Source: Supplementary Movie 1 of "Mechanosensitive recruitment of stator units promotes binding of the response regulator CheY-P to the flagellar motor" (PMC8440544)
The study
The authors ask whether the mechanical load on the E. coli flagellar motor, and the torque-generating stator units it recruits, affect binding of the signalling protein CheY-P to the motor. Cells with sheared, sticky flagella are tethered to glass by a flagellar stub, so that the motor turns the cell body about a fixed point.

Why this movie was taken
It illustrates the method for comparing freely rotating motors with motors whose rotation is obstructed. A latex bead (4.5 µm in the methods) is held in an optical trap, and the microscope stage is moved to bring the bead into the path of one rotating tethered cell. The experiment used the MotAB+ strain (cheR, cheB, cheY and cheZ deleted, carrying CheY-EYFP on a plasmid); the strain in this clip is not stated. Single panel, apparently phase contrast, with cells dark on blue; the blue is probably only display colour, not a fluorescent marker. No clock or scale bar is visible in the frames supplied, and the frame interval of this clip is not given.

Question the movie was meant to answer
How does the tethered cell move before and after the trapped bead is brought to it?

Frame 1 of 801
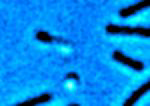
Each E. coli here carries rotary motors in its envelope. MotA/MotB stator units, anchored to the cell wall, let protons flow down their gradient into the cell and use that energy to turn the rotor, whose C-ring of FliG, FliM and FliN sets the direction of rotation. CheY-P binding to FliM and FliN favours the switch from counterclockwise to clockwise. When a sheared flagellar stub sticks to the glass, the motor turns the whole cell body, a heavy viscous load. From other work, stators sense load: high load stabilises their attachment and more of them engage. The trapped bead will obstruct one such cell, so the authors can ask whether a motor that pushes but cannot turn binds CheY-P differently.

A single frame cannot show rotation. Several rods lie flat and dark along their length, so they are in the focal plane and may be stuck to the glass. One isolated cell has a dense end and a fading remainder, as if tilted out of focus, which would fit a body held at one point; it is a candidate for the tethered rotor. The compact dark-and-bright object near it is the best candidate for the trapped bead, although at about one and a half cell widths it looks small for 4.5 µm, and a cell standing on end could look similar. It lies clear of the isolated cell, so this is probably the unobstructed state.

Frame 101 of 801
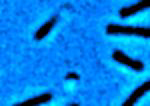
The isolated cell is the tethered rotor, and its flagellar motor is turning the whole body. It makes about 1.8 turns in these 100 frames, clockwise in this view with no pause or reversal, so a turn takes about 55 frames. The dense end circles tightly, with the pivot only about half a cell width from its tip, while the faint end sweeps widely around it; the stub therefore probably holds the cell near its dense end. The steady one-way sweep fits stator units driving against viscous drag, and argues against Brownian swivelling of a loose cell. The viewing side is not given, so the motor's own direction and its CheY-P state cannot be inferred.

More of the body comes into focus at some headings than at others, suggesting that it tilts as it turns. The flat rods stay put, so the stage has not moved, and no bead touches the rotor: this is the free-rotation baseline. The compact object changes its contrast in place, as a bead jittering in a trap might, though with the stage at rest an upright cell wobbling on its own tether cannot be told apart from it.

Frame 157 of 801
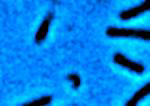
The flagellar motor keeps turning its cell body in the same direction, with no reversal: almost one clockwise turn in this view (about 340°) over 56 frames. Whether that means clockwise motor rotation depends on the viewing side, which is not given, so CheY-P binding still cannot be inferred.

The turning is uneven, and the pattern repeats from the earlier turns: the body slows to about 5° per frame around the headings where most of it is in focus, and speeds up to about 8° per frame roughly a third of a turn earlier. At the slow headings the tilted body may lie flatter and closer to the glass, raising viscous drag; a bent or springy tether could also do this.

In the last few frames the rotor and the stuck rods shift together by about a third of a cell width, so the stage has started to move. The compact object's dark side swings round and its bright centre dims, but its edge nearest the rotor does not travel with the stuck cells. That favours an object held in the trap over one attached to the glass, although the shift is still small. No bead contact is visible yet.

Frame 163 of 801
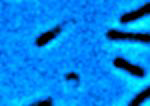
The flagellar motor is still turning its cell body freely in the same sense. The body passes smoothly through intermediate headings, about 30° clockwise in this view over six frames, with no pause or reversal. At roughly 5° per frame this is slower than the average over a whole turn, but the body also slowed at these headings on its earlier turns. That fits uneven drag around the circle better than a change in torque. With continuous turning and no contact, viscous drag is probably still the main load on the stators.

The stuck rods move together by nearly half a cell width, and the rotor's dense end follows, so the stage is still moving. The compact object does not follow: its near edge stays in place while its dark side and bright centre change rapidly. It therefore behaves more like a bead held in the trap, perhaps jittering or pulled by the moving fluid, than like a cell on the glass. It still looks small for 4.5 µm.

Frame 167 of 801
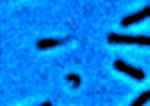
The flagellar motor still swings its body freely, with no sign of obstruction. The free end turns another 25–30° in the same sense, with no pause or reversal, and the advance is even, about 13° for every two frames, so there is no sign of a change in motor torque. The free end stays blurred, so the body is probably still tilted on its tether, with viscous drag as its main load.

The stuck rods shift together by roughly a third of a cell width, so the stage is still moving and brings the tether with it. The compact object hardly follows. Its dark side grows and rocks round, but the outline stays near the same place, as expected for a bead in a fixed trap and not for an upright cell fixed to the glass.

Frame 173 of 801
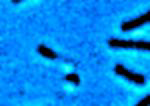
The motor is still turning its cell body freely in the same sense, but the sweep now brings the free end close to the compact object. The body turns about 35–40° clockwise in this view, with no pause, so the motor is neither slowed nor stalled.

The stuck rods move by more than half a cell width and the rotor's anchored end follows, while the compact object stays in place. Over the whole stage movement so far the glass has travelled nearly two cell widths past it, so it is almost certainly held in the optical trap and is probably the bead, although it still looks small for 4.5 µm.

The faint free end, probably tilted out of focus, is not visibly held back, so contact is not established. Viscous drag probably still sets the motor's load.

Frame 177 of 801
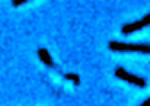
The flagellar motor keeps turning its cell body as the stage carries the tether toward the trapped object, and the torque is not visibly blocked. The body turns another 25–30° clockwise in this view at about 7° per frame, at least as fast as before.

The stuck rods move by about a third of a cell width while the compact object stays put, supporting the idea that it is the trapped bead.

The faint free end now seems to meet or overlap the object's edge. The free end's dim outline sits slightly behind the dense end's heading, but it looked the same at this heading when nothing was near, so this is the optics of a tilted end and not a body held back. With no loss of speed, a pass at another height or a pass just short of the bead is likelier than a firm touch. Viscous drag probably remains the stators' main load.

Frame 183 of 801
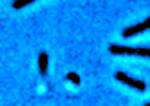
The motor carries its cell body past the trapped object without stalling, so the torque from its stators is still spent mainly on viscous drag. The body turns about 33° clockwise in this view, and the free end swings away to leave a clear gap beside the object. The overlap in my last note was therefore at most a glancing touch, or simply a tilted cell passing at another height. The body advances by about 12°, 7° and 14° in successive two-frame steps; a single slower step like this also occurs far from the object, so it is not evidence of drag against it.

The stuck rods and the tether move together by nearly half a cell width while the compact object stays put, again favouring a trapped object. It briefly looks ring-like and then regains its dark cap, perhaps from axial or rotational jitter in the trap.

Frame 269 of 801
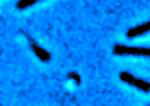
The motor keeps turning its cell body, about 1.4 turns in the same sense, without a lasting stall or reversal. But on one pass the trapped object briefly holds it back: as the free end comes up against it, near frames 235–239, the body slows to about 2–3° per frame for some four frames, then swings on past. That short stretch takes about nine frames, against about six at the same headings on earlier turns. The object's near edge recedes by about a quarter of a cell width during the slow spell and then returns. Together these point to a real brush, in which the motor pushes the bead aside or slides past it, although overlapping images could cause part of the apparent shift.

Elsewhere the body again slows where most of it is in focus, which fits drag or tether stiffness varying around the circle. The average is now about 63 frames per turn, with viscous drag still the main load outside the brush.

The stage mostly rests, then carries the stuck cells and tether about half a cell width as the object stays nearly put. The object's dark cap rocks back and forth without circling, as a bead jittering in a trap could.

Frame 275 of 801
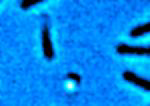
The motor keeps driving its cell body freely in the same sense, on the part of the circle farthest from the trapped object. The body turns about 40° clockwise in this view over six frames, between 6° and 7° per frame, matching the roughly 60-frame turn I estimated before. Nothing touches it here, so stators are still pushing against viscous drag rather than an obstacle. More of the body comes into focus as it turns, as at similar headings on earlier turns, which again fits a tether that holds the cell at a tilt that varies with heading.

The stuck rods and the anchored end shift together by close to half a cell width while the object stays put, so the stage is moving the rotor closer to the object. The object now lies farther inside the free end's reach than at the earlier brush, so firmer obstruction could be tested when the sweep comes round. Its bright centre sharpens and its cap rocks without circling, consistent with jitter in a trap.

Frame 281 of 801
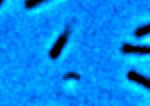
The motor keeps turning its cell body without obstruction and in the same sense, sweeping about 40° clockwise in this view over six frames. That again matches the roughly 60-frame turn, so viscous drag is probably still the stators' main load. The advance is even, about 13° for every two frames, giving no sign of a change in torque. The free end fades while the dense end stays sharp, so the body is probably tilting out of focus as it leaves the heading where most of it is visible.

The stuck rods and the anchored end shift together by about half a cell width, while the object stays in place. The stage has thus narrowed the gap, and the object lies well inside the body's sweep. At this speed the free end has a little over a quarter of a turn to go before reaching it, so obstruction remains untested. The object's dimmer centre and rocked cap again fit trap jitter.

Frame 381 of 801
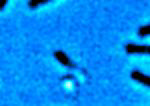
The motor is now obstructed: its stators probably still push, but the rotor cannot carry the body past the trapped object. The body first turns freely for about another quarter turn at its usual speed, about 6° per frame. Near frame 297 the free end meets the object; within about four frames the speed falls almost to zero, the body advances only some 5–10° more, and from about frame 303 it holds one heading to within about 4°, longer than a full free turn. A last stage movement of about a fifth of a cell width coincides with the stop; the stage then rests.

At contact the object shifts away from the cell, by roughly an eighth to a quarter of a cell width, and stays there. That is what a bead pressed against its trap by a pushing cell should do, although the cell's halo may exaggerate the shift. The free end's curved outline looks the same as in free rotation at this heading, so it is not evidence of bending.

Motor torque is probably now balanced by the trapped bead instead of viscous drag. In other work, the stators' proton flow is tightly coupled to rotation (PMC9426426), so it should nearly cease here. Stopping at the obstacle argues against chance motor failure, but continued torque and CheY-P binding are not visible.

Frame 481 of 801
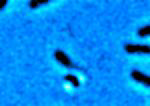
The motor stays stalled against the trapped bead. Its body keeps the same heading to within about 4° for another 100 frames, time for more than one and a half free turns, while the stuck rods show the stage is at rest. There is no slow drift in heading either, so the body neither slips round the bead nor is pushed back by the trap.

The body also never swings back. A sustained reversal would drive it away from the bead with nothing in the way, so the motor has probably kept pushing in one direction. The bead stays displaced away from the cell, as it would under a continued push. A cell now stuck to the bead or glass could look much the same; only taking the bead away could separate these.

The faint free end flickers by a few degrees without slipping past, and the bead's rim contrast fluctuates, as trap or focus jitter would cause. In other work, stator units detach very slowly from motors working near stall (PMC9464220); neither stator number nor CheY-P binding is visible here.

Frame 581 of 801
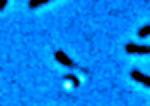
The motor stays stalled against the trapped bead, with no sign of slipping past, backing off or reversing. The body keeps its heading to within a few degrees for another 100 frames, so the hold has now lasted roughly four and a half free turns. The anchored end, the stuck rods and the displaced bead also stay in place, so the geometry of the obstruction is unchanged. The long hold makes a brief pause unlikely and fits a steady push in one direction, although a cell stuck to the bead or glass could look much the same.

The faint free end appears at times as a continuous curve and at times as a separate dim patch, while the bead's own contrast fluctuates. The tilted, out-of-focus end has the same curved outline in free rotation at this heading, so it does not report mechanical strain. If the stators are still engaged, their torque is balanced by the bead with almost no rotation; any slow change in their number or in CheY-P binding would not show in body position.

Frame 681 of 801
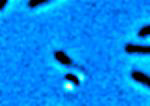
The motor remains stalled against the trapped bead. The body holds its heading to within a few degrees for another 100 frames, bringing the hold to roughly six free turns. It neither slips past nor swings back, and the anchored end and stuck rods stay essentially in place. This still fits stators pushing steadily in one direction, with their torque balanced by the bead and almost no rotation.

The bead's dark cap keeps rocking and its bright centre fades and recovers, while the dense part of the body does not turn with it. The bead therefore seems to jitter in the trap much as it did before contact, which is weak evidence against a rigid bond between cell and bead; a cell stuck to the glass would still look the same.

In other work, stators exchange and motors remodel over seconds to minutes. Without a frame interval I cannot tell whether this hold is long enough for that, and body position would not reveal it.

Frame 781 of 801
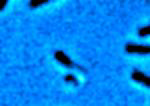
The motor stays stalled against the trapped bead, its body holding the same heading to within a few degrees for another 100 frames, or about eight free turns in all. The anchored end and the stuck rods stay put, and the body neither slips past nor reverses. The bead, too, remains slightly displaced away from the cell, as it has since contact, which fits a sustained push better than a motor that has gone slack.

The faint free end looks almost straight at some moments and curved at others, while the dense part hardly moves; small changes in tilt or focus explain this without a steady bend. The bead's bright centre dims at the end, a flicker probably due to axial jitter in the trap, as the body does not respond.

In other work, a tethered motor already works near its stall torque, because dragging a cell body is a heavy load (PMC9464220). If that holds here, the bead has stopped rotation while changing torque rather little, a useful contrast when asking what affects CheY-P binding. The bead has not been withdrawn, so whether this motor can resume turning is untested.

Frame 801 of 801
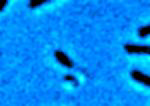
The motor stays stalled against the trapped bead to the end of the movie. The body keeps its heading to within a few degrees over 20 frames, in which free rotation would have carried it through about a third of a turn. The bead's bright centre, which had faded, is back within three frames and keeps fluctuating while the dense part of the body holds still, so that fade was trap or focus jitter rather than a lasting change at the contact. The free end's dim outline breaks up and re-forms without swinging past or away from the bead.

Before the bead lies fully in its path, the motor turns the cell steadily in one direction, slowed only briefly by one brush; once the free end meets the bead squarely, rotation stops for about eight turns' worth of time. Stators that keep pushing against the obstacle are the likeliest explanation, and the bead's small, lasting displacement from the cell supports it. But the bead is never withdrawn, so adhesion or a failed motor is not excluded. Stator number and CheY-P binding are not visible here; they need fluorescence measurements.

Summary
Each flagellar motor uses proton flow through cell wall-anchored MotA/MotB stators to turn its rotor. In this tethered E. coli, a flagellar stub apparently fixed to the glass makes the motor turn the whole cell body. Times are frame numbers because no clock is given. From frame 1 to about 297 the body sweeps about five turns round its anchored, dense end in one direction (clockwise in this view). A turn takes about 56 frames at first and 60–65 later, with viscous drag probably the main load. The stage carries the cell toward the trapped object in two main moves, about frames 153–185 and 247–289, more than three cell widths in all. An apparent overlap near frame 177 does not slow the body; a brush near 235–239 slows it for about four frames before it slips past. Near frame 297 the free end meets the object again, and within about six frames the body stops. It then keeps its heading to within about 4° until frame 801, about eight free turns' worth of time, while the object stays slightly displaced away from the cell. Stators probably keep pushing, balanced by the bead, but the frames cannot show torque, stator number or CheY-P binding.

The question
The movie answers the question clearly for movement. Before the bead obstructs it, the tethered cell turns steadily one way: frames 1, 167 and 269 show different headings, and 157 to 183 and 269 to 281 show the continuous sweep. With the bead in its path, the cell stops and stays stopped: frames 481 and 801 show nearly the same heading beside the bead. The bead's identity is inferred from its staying put while the cells move past it with the stage; it looks small for 4.5 µm. Why the motor stays stopped is only partly answered. Stopping at the obstacle and the bead's lasting displacement favour a mechanical stall, but the bead is never withdrawn, so adhesion or later motor failure remains possible.

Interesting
The motor turns its body unevenly: in the first turns it slows to about 5° per frame near headings where more of the body is in focus, against about 8° elsewhere. Heading-dependent tilt and drag near the glass, or a springy tether, could cause this. I am confident of the unevenness, less of the cause. Height-sensitive imaging at known frame times would test it.

No reversal is visible, turning or stalled; any reversal during free rotation would have to be over within about two frames. The motor may be locked in one direction by very low or very high CheY-P occupancy, or simply switch rarely. Confidence in the cause is low: the strain and viewing side are unknown. Longer recordings at several CheY-P levels would help.

At contact the bead moves away from the cell by roughly an eighth to a quarter of a cell width and stays there, while the body creeps only some 5–10° before holding. A bead pressed aside in its trap by continuing torque is the simplest reading. Confidence is moderate, because the cell's halo overlaps the bead. The earlier brush, with a slowed body and a briefly displaced bead edge, points the same way. Calibrated bead tracking could give the stall torque; withdrawing the bead would reveal recoil and whether rotation resumes.

